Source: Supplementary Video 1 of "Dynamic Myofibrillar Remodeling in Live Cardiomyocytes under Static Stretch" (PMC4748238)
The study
The authors culture single neonatal rat ventricular cardiomyocytes for 5 days in collagen-coated microgrooves on an elastic PDMS membrane, apply a sudden uniaxial 6% stretch that is then held, and film the sarcomere pattern of the living cells for up to 4 h.

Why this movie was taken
It belongs to the longitudinal-stretch experiments, in which the stretch runs along the groove and the cell's long axis. One panel, greyscale, no dye or tag: the signal is label-free second harmonic generation from sarcomeric myosin filaments, so bright bands are myosin (A-bands); Z-discs and membranes are not shown. The cells beat, so each image is rebuilt line by line from the relaxed (diastolic) phase. Images are 10 min apart; the printed clock, read as h:min after stretch, runs from 00:20 to 01:50. A few frames may be repeats. Yellow and green arrows in the last frame were added by the authors. No scale bar is visible in the frames supplied.

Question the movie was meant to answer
Does the sarcomere pattern of the myofibrils change while the cell is held under longitudinal stretch, and if so, where and when?

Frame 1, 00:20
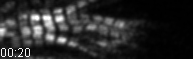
This is part of a single neonatal heart muscle cell, whose myofibrils are chains of sarcomeres joined end to end. In each sarcomere, bipolar myosin filaments pull actin inward from the Z-discs, and the chain passes that force to the cell's adhesions. Only ordered myosin generates second harmonic signal, so each bright block is one A-band, and each dark gap holds the I-bands and an unseen Z-disc.

A held 6% stretch along these chains should initially lengthen each sarcomere by about that much, changing filament overlap and raising passive tension. The cell could bear this strain, let its attachments slip, or restore resting length by adding sarcomeres in series. The movie tests whether, where and when the pattern changes.

Twenty minutes after the stretch, the contractile array is intact but uneven. In the thicker part, neighbouring myofibrils hold their A-bands nearly in register, suggesting lateral coupling. Toward the tapering end they splay into separate strands, and their bands become narrower, fainter and less aligned, probably because those myofibrils are thinner, less ordered or partly out of focus. Beyond the upper myofibril's last clear A-band, a faint unbanded streak runs on for about two sarcomere spacings, so some ordered myosin already lies there. Further out, and beyond the tips of the myofibrils below, signal falls nearly to background, although cytoplasm, actin or membrane could still extend further. With no pre-stretch frame, this is the baseline.

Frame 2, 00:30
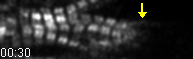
Over these ten minutes the cell keeps its contractile lattice: A-bands in the thicker part can be matched one to one, shifting together by only about a tenth of a sarcomere, so no insertion or loss is detectable there. Whether those sarcomeres are still longer than at rest cannot be read without a pre-stretch frame.

The change is at the tapering end. The last distinct A-band of the upper myofibril dims and blurs, while weak, poorly banded signal becomes clearer beside and just beyond it, at the end of the middle myofibril. Some myosin there is ordered enough to detect but not yet stacked into sharp A-bands. That could be early assembly at the myofibril ends, where premyofibrils are thought to mature, or existing filaments shifting into focus or losing alignment. The lower myofibril's A-bands also dim by roughly a fifth over the same interval, so a change of focal level is a strong candidate. One interval cannot separate these.

The authors' arrow marks a site just beyond the tip, on the faint streak that was already there, but no definite new sarcomere is visible at it.

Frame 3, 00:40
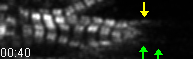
The upper myofibril now carries ordered myosin further toward the cell tip, the first sign in this movie that could be sarcomere addition in series. Its last clear A-band is sharper again, and the faint streak beyond it has resolved into about two weak, thin segments, spaced roughly one sarcomere apart, reaching the yellow-arrow site. That spacing suggests myosin filaments are being aligned on thin actin bundles already there, probably held under tension by the end adhesions. A strand settling into focus could look similar, so the segments need to persist and brighten.

Along the green-arrow line, haze rises above background for the first time. It is still without A-bands, but it gains proportionally far more than the established bands do.

The older array is not wholly still. The side branch that splays from the trunk shifts back toward it by roughly a third of a sarcomere, as if it had slackened or swung, without clear loss of a band. In the lower myofibril, an A-band that was only haze before appears near the tip. The same myofibril's other A-bands and its thin tail dim as it appears, so a new level coming into focus is likelier than insertion. In the thicker part, A-bands keep their number and spacing.

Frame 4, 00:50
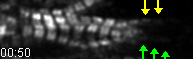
The upper myofibril's new end segments have passed the first half of the test I set: they persist, and the inner one is now brighter and more compact, with a clearer dark gap before the next. The outer one, at the first yellow arrow, stays in place but is still thin and no brighter. Both continue the spacing of the older A-bands, so myosin filaments are probably stacking into register on an existing actin strand. The inner segment's lead fits maturation outward from the established sarcomeres, although a tilted strand coming into focus could give the same gradient.

Ordered myosin also becomes more detectable further out. At the second yellow arrow a faint patch now stands above background, though it is too weak to call an A-band. Along the green-arrow line the haze has begun to gather into weak patches on a thin line, about half again as strong as before at the outermost site, while the established bands scarcely change. Simple brightening of the whole focal plane does not explain that. The middle myofibril's diffuse end has resolved a faint spot at its edge, perhaps the same clustering at an earlier stage. In the thicker part the A-bands still match one to one, so any series addition remains confined to the tip.

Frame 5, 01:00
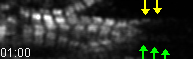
The tip mostly holds what it had gained, which matters because a brief focus effect need not persist. The upper myofibril's outer segment, at the first yellow arrow, keeps its place and looks slightly more distinct, but it is barely brighter. The inner segment also stays and has broadened. The two segments have now been present together for three successive frames, which fits myosin stacks held in register on a lasting strand. Several established A-bands in the lower part of the cell became softer and dimmer over the same interval while the upper ones did not, so focus or tilt is shifting across the cell and small brightness gains at the tip should not be read as growth. At the second yellow arrow the faint patch remains too weak to call a band.

Along the green-arrow line, the weak patches persist at very roughly sarcomere spacing and are marginally stronger, probably sparse myosin on a thin strand. The middle myofibril's edge spot has not sharpened, which weakens my suggestion of clustering there. A-bands in the thicker part still match one to one.

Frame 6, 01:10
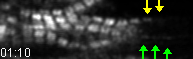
The upper myofibril's two end segments now look more like separate sarcomeres. The inner one is brighter and more compact, and a clearer dark gap divides it from the outer one, as expected if myosin filaments are drawn into register and cleared from the I-band and Z-disc zone between them. The outer segment lies slightly further out and is not clearly brighter, so it still lags. It shows a faint split into two lobes, perhaps because opposite filament polarity cancels signal at the centre of an A-band, but it is too dim to be sure. No band has formed at the second yellow arrow, where the faint patch is little changed.

Along the green-arrow line, the patches now lie on a narrower, more continuous strand. Its outermost part is about half again as bright, while the established upper A-bands gain only a few per cent, so more myosin is probably aligned along this thin bundle, or the bundle has come better into focus on its own.

Several lower A-bands have sharpened again without changing number, so their dimming at 01:00 was probably focus. Improved focus may explain some of this interval's sharpening at the tip too.

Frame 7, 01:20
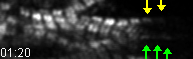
The largest change is a shift in which myofibrils lie in focus. The upper myofibril's established A-bands brighten by about a quarter while the lower ones dim, and neither changes in number. Against that, the upper myofibril's inner end segment brightens by about a third and now resembles an established A-band. Its form is the better evidence of maturation, since most of the gain in brightness is shared with its older neighbours. The outer segment persists but remains thin, and the second yellow arrow still marks only a trace.

Along the green-arrow line, the innermost patch is brighter and more clearly a short streak, but by about as much as the upper A-bands. This is probably the same focus change rather than more myosin. The patches further out hold their earlier level, so the strand itself persists.

The middle myofibril's diffuse end has gathered into an uneven patch roughly level with the upper inner segment, perhaps early lateral registration. Some mid-cell bands look double-lobed, consistent with opposite filament polarity. I see no clear insertion among the established sarcomeres.

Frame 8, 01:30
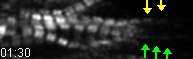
The largest change is probably in which myofibrils lie in focus rather than in how many sarcomeres the cell has. In the thicker part, the lower myofibril's A-bands become bright and sharp, but each was already present, dimmer, in nearly the same place at 01:20, so no sarcomere has been inserted. Several now show two lobes with a darker centre, as expected if oppositely oriented myosin halves cancel signal at the M-line; in zebrafish muscle, second harmonic signal is typically absent there (PMC4676038). These bands continue the oblique columns of the bundle above, suggesting shared registration across a gap without ordered myosin.

Toward the tip, the upper myofibril's established A-bands and its inner end segment dim together by about a third, fitting a focus or tilt change better than disassembly. The outer segment at the first yellow arrow holds its place and dims only slightly, so ordered myosin persists there. Only a trace marks the second.

The middle myofibril's end remains granular. The green-arrow strand dims in step with the upper myofibril but stays visible as a thin line well above background. It is several times stronger than at 00:20, when the upper A-bands were about equally bright, so focus can account for this interval's dip but not easily for the strand's existence.

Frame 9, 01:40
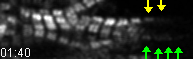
The upper myofibril's end now behaves like a continuation of its mature chain. Its inner end segment returns as a compact A-band alongside its established neighbours, with clear dark gaps on either side, so the dimming at 01:30 was not disassembly. The outer segment, at the first yellow arrow, is clearer and has moved slightly outward while the older A-bands stay put, but it remains thin and much weaker, as expected if fewer myosin filaments are stacked there. The lower myofibril's A-bands dim as the upper ones brighten, reversing the last interval, so focus or tilt probably explains much of this gain. The second yellow arrow still marks only a trace.

Along the green-arrow line, the strand brightens together with the upper myofibril. The innermost patch becomes a short bright streak and weaker patches lie further out, very roughly a sarcomere apart. This recovery suggests that the strand shares the upper myofibril's focal level, and that its sparse myosin on a thin bundle is a lasting structure, though none is yet a sharp A-band. The middle myofibril's end stays granular, and I see no insertion among established sarcomeres.

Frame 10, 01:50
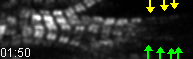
The upper myofibril's strand now shows ordered myosin further toward the cell tip. Beyond its compact inner end segment, weak patches continue past the second yellow arrow to a newly marked third site, following a slight bend. Signal around that site roughly doubles while the established A-bands dim. The patches' roughly sarcomeric, uneven spacing suggests sparse myosin filaments aligning along a thin actin bundle, perhaps an early stage of series addition, but none is yet a sharp A-band. The outer segment at the first yellow arrow has faded and lies further out as this signal appears, so a tilted strand passing through focus, or myosin spreading along it, could explain both.

The green-arrow strand's innermost patch dims, much as the upper A-bands do, but its outer patches nearly hold their level. Lower A-bands brighten again without changing number, and I see no insertion among established sarcomeres.

Over the movie, the best-supported change is the inner end segment's maturation into an A-band-like block from about 00:40. The appearance of the green-arrow strand is nearly as well supported, although it carries no sharp A-band. Without pre-stretch or unstretched cells here, stretch cannot be shown to be its cause.

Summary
Myofibrils in this neonatal heart muscle cell are sarcomeres in series: myosin pulls on actin, and the chain transmits force to the adhesions. A held stretch should lengthen each sarcomere at first; adding sarcomeres at the ends could restore resting length. Second harmonic signal reports only ordered myosin.

From 00:20 to 01:50 the A-bands of the thicker part kept their number and approximate spacing. By 00:40 a side branch had shifted by roughly a third of a sarcomere, and one lower A-band near the tip had become visible, probably by focus. The lasting change was at the tapering tip. At 00:20 the upper myofibril ended in a clear A-band with a faint streak beyond. By 00:40 that streak had resolved into about two weak segments. The inner one became compact and by 01:10–01:20 resembled an established A-band; it dimmed at 01:30, probably from focus, and was sharp again at 01:40–01:50. The outer one stayed thin and faded at 01:50, when faint patches appeared further out. Below, along the green arrows, a thin strand of sparse myosin rose from background between 00:30 and 01:10 and then persisted, fluctuating with focus, without forming sharp bands. The simplest reading is myosin stacking into register along pre-existing, probably actin-based, bundles.

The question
The movie answers this partly. The pattern does change, at the free ends of the myofibrils and not clearly among established sarcomeres. Frames 00:20, 00:40, 01:10 and 01:50 show it: a diffuse streak becomes one well-formed A-band-like block, from about 00:40 onward. This supports addition of roughly one sarcomere in series, although Z-discs are unseen. Focus alone explains this poorly: 00:40 and 01:50 show the neighbouring established A-bands about equally bright, yet the inner segment is about 1.7 times and the outer green-arrow signal over three times brighter at 01:50. The outer yellow-arrow and green-arrow sites therefore gain ordered myosin, but whether it amounts to sarcomeres is provisional, because no sharp A-bands form and a local tilt remains possible. The first 20 minutes are missing, and nothing here compares stretched with unstretched cells, so the movie cannot show that stretch caused the change.

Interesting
The tip segments creep outward between 00:40 and 01:50, the inner by about a third of a sarcomere spacing and the outer by about half, while older A-bands barely move. Young sarcomeres may be lengthening, or the tip may be extending. Confidence is moderate for the inner segment and lower for the outer, whose shape changes at 01:50. Tracking labelled α-actinin and adhesions together would separate these.

The two strands seem to fill differently. The upper one matures from the inside out, while the outer green-arrow patches strengthen over the same interval. One-by-one appearance is what a stitching model of sarcomere assembly predicts, and near-simultaneous appearance along a fibre is what a template model predicts; human stem-cell cardiomyocytes show elements of both (PMC6307863). Confidence is low, because the patches are faint. Imaging actin and α-actinin alongside myosin would test it.

Some A-bands appear double-lobed, at times before 01:30 and clearly then. Opposed myosin polarity could cancel signal at the M-line, so lobes might mark well-aligned filaments. In zebrafish, staggered neighbouring sarcomeres also produce split bands as an optical effect (PMC4676038). Confidence is moderate for mature bands and low for the tip. Labelled myomesin and polarization-resolved, three-dimensional second harmonic imaging would check this and exclude overlapping myofibrils.

